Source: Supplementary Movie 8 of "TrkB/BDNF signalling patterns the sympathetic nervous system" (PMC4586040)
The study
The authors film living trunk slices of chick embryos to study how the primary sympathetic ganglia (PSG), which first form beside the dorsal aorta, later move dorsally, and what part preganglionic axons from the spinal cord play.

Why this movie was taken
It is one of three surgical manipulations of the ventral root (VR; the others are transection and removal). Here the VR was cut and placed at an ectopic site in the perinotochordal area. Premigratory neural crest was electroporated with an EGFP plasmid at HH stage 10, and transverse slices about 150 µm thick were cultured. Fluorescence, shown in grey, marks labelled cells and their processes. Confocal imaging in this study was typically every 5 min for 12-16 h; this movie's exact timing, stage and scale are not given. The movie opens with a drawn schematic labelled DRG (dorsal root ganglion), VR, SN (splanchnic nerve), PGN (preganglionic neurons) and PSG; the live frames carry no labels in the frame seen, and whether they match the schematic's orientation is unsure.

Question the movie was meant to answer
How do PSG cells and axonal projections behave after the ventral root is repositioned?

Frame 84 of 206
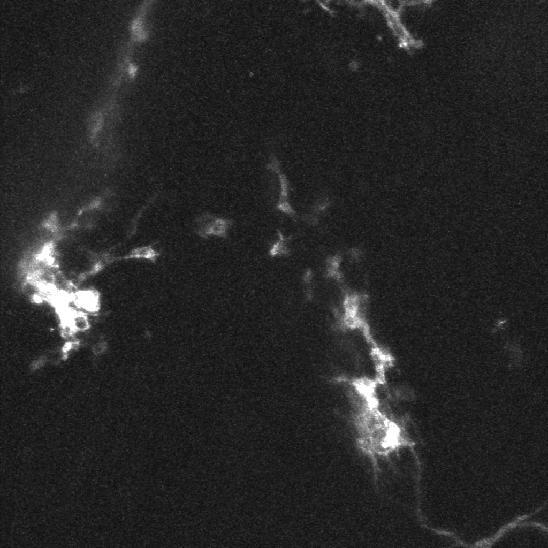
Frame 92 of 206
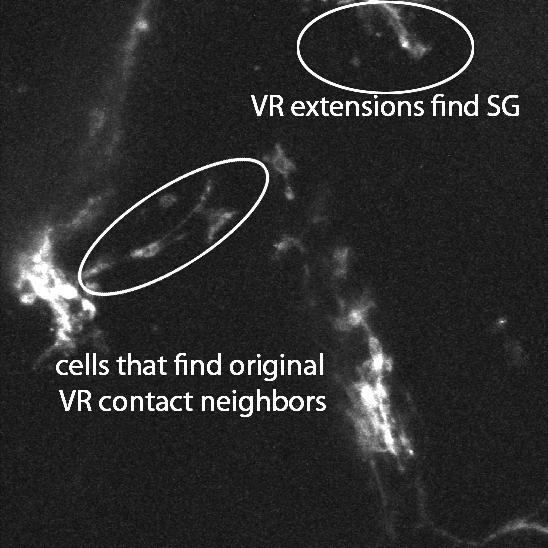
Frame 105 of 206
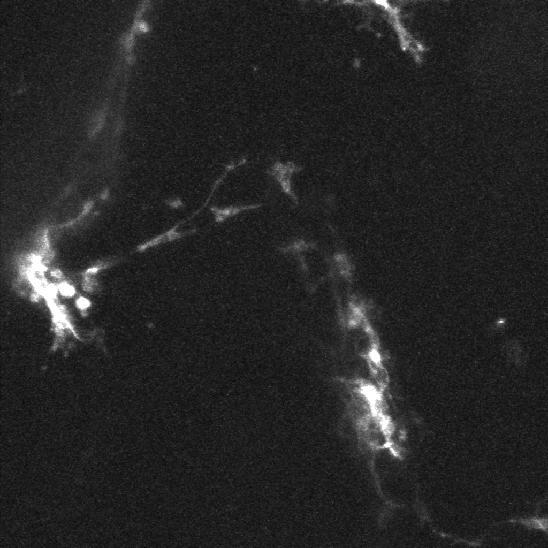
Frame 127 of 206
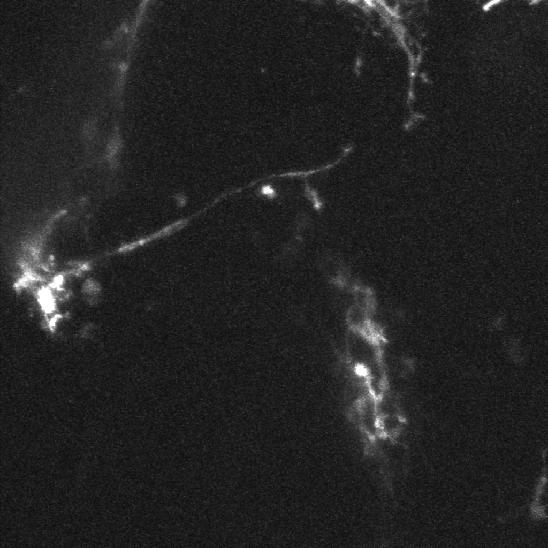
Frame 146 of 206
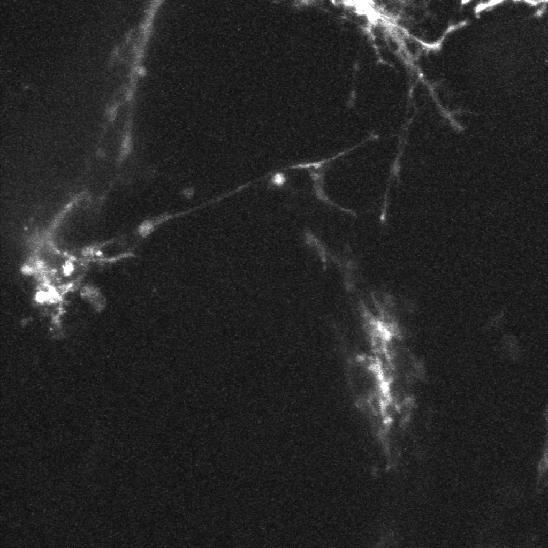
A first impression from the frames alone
Loss of a ventral link coincides with the onset of dorsal movement of the ganglion. Seen: a long fibre from the ventromedial edge lengthens toward the PSG base (53-77) and forms a continuous strand with it (83-105). It is broken at 106-112 and withdrawn or out of view by 118-127. The notes record that the PSG body was fixed until about 105 and then shifted dorsally, with the rear drawing up most. Inference: the ganglion's tail may have been tethered ventrally, so movement could need detachment as well as attraction. This timing precedes lasting VR contact at 172, so contact-dependent pulling is a poorer explanation for that part of the shift. It is one coincidence, part of the displacement may be tissue drift, and the strand may be too thin to bear load.

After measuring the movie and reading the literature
A ganglion sped up as a strand broke
In one chick embryo slice, a thin strand below a young sympathetic ganglion came apart as the ganglion sped up dorsally, but the ganglion had also been stationary before the strand reached it and its front moved first, so the film gives little reason to think the strand was holding it back.

No strand was cut and no second slice with this surgery is available, so the cause of the movement is untested. What follows concerns one strand and one ganglion.

When the ventral root was moved, the sympathetic ganglion stalled and later shifted dorsally. The first reader saw a fibre join its ventral end and come away as the shift began, and suggested that the ganglion had been tethered.

The strand is real. It meets a faint rear process by frames 83-84, thins sharply by 87-89, and is lost over 103-107. It runs within pixels of the image edge, but its stub can be seen withdrawing and branching. The dorsal shift is real: landmarks are still at the break and later account for perhaps 5-7 of about 25 px by frame 149.

The coincidence partly stands, and this goes against my reading. Tracked speed was higher in the seven steps after frame 105 than before in 15 of 15 combinations of window and setting, although these share one movie. Two of 7 edge or intensity measures, 3 of 14 tracking fits, and 4 of 9 rear measures overall put onset at 104-106. The strand's earlier thinning also lies close to the earliest onsets.

Other evidence makes restraint unlikely. The ganglion made no dorsal progress over 53-77, before the link existed; texture crept ventrally. Ventral creep had given way by 88-102 in 11 of 14 fits, while the strand, though thin, was still traceable. After 105 the dorsal and middle parts outran the rear in 10 of 10 comparisons, where release of a rear anchor would be expected to free the rear first (inference). The rear's speed was ordinary: 22-41 of 68 later windows matched it, and no single step stood out. Other ventral processes stayed out to about frame 119, then shortened with the body. Axons from the moved root were lengthening over the same frames, so another change coincides.

None of 5 other movies viewed shows a link and break, but none repeats this surgery.

The paper reports rear protrusions, stretching and a 'tug-of-war', but not this fibre; Fig. 3 does not show it. The nearest test opened is in zebrafish olfactory placode, where cutting anchored axons left cell movement unchanged. I put incidental or consequent loss at about 65% and a tether at about 12%. What remains new is one timed coincidence.

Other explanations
Tether release permits movement (about 12%): for, speed-up at the break in 15 of 15 combinations and thinning at 87-89; against, stall before the link, front leads, no clear rear recoil (a fast small recoil between frames, nominally 5 min, could be missed).
Pull by VR axons or bridging cells as sole cause of the shift (about 15%): for, VR tips lengthen and leading cells lie at the dorsal tip, front leads; against, no visible VR contact with the body until about 165-172.
Mainly tissue drift or growth (about 8%): for, landmarks rise 5-8 px by 149; against, they are still while the body turns.
Separately, the exact break frame could be a focus or image-edge effect (about 15%): for, strand dim and within 1-7 px of the edge; against, its stub is seen retracting.

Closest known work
PMC4586040 (source, opened): same movie; rear protrusions, stretching and tug-of-war; no fibre loss or timing. 
PMC5561127 (opened, passages): nearest test. In zebrafish olfactory placode, axons anchored to the brain were laser-cut and cell bodies kept moving alike. Same question of anchored axons and displacement of a neuronal cluster; different tissue, and a causal test that is missing here. 
PMC3062553 (opened, passages): migrating neurons must detach at the rear; same principle, single cells. 
PMC11329663 (opened, passages): mouse motor-nerve ablation misplaces sympathetic cells; no tether. 
PMC11790904, PMC7490296: search results only, not opened. 
Left as new: one timed example of a ventral fibre contact lost as a sympathetic ganglion sped up.

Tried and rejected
My own first claim that speed did not change at the break rested on edge positions; texture tracking showed a rise in all three windows, so it is narrowed to 'no recoil-like jump of the rear'. A first estimate that few fits put the onset at 104-106 was also too low; counts are 3 of 14 and 2 of 7. Dot tracking in checks followed the wrong object and was replaced. High-threshold edges (T3, T4) jump as cells dim; one tracking fit (sigma 1.5, step 3, dorsal) failed. Freeze-frames were removed; brightness steps at 31, 44, 53 mark likely splices, so timing starts at 53. The tracker recovered synthetic shifts of 0.5, 1 and 2 px.

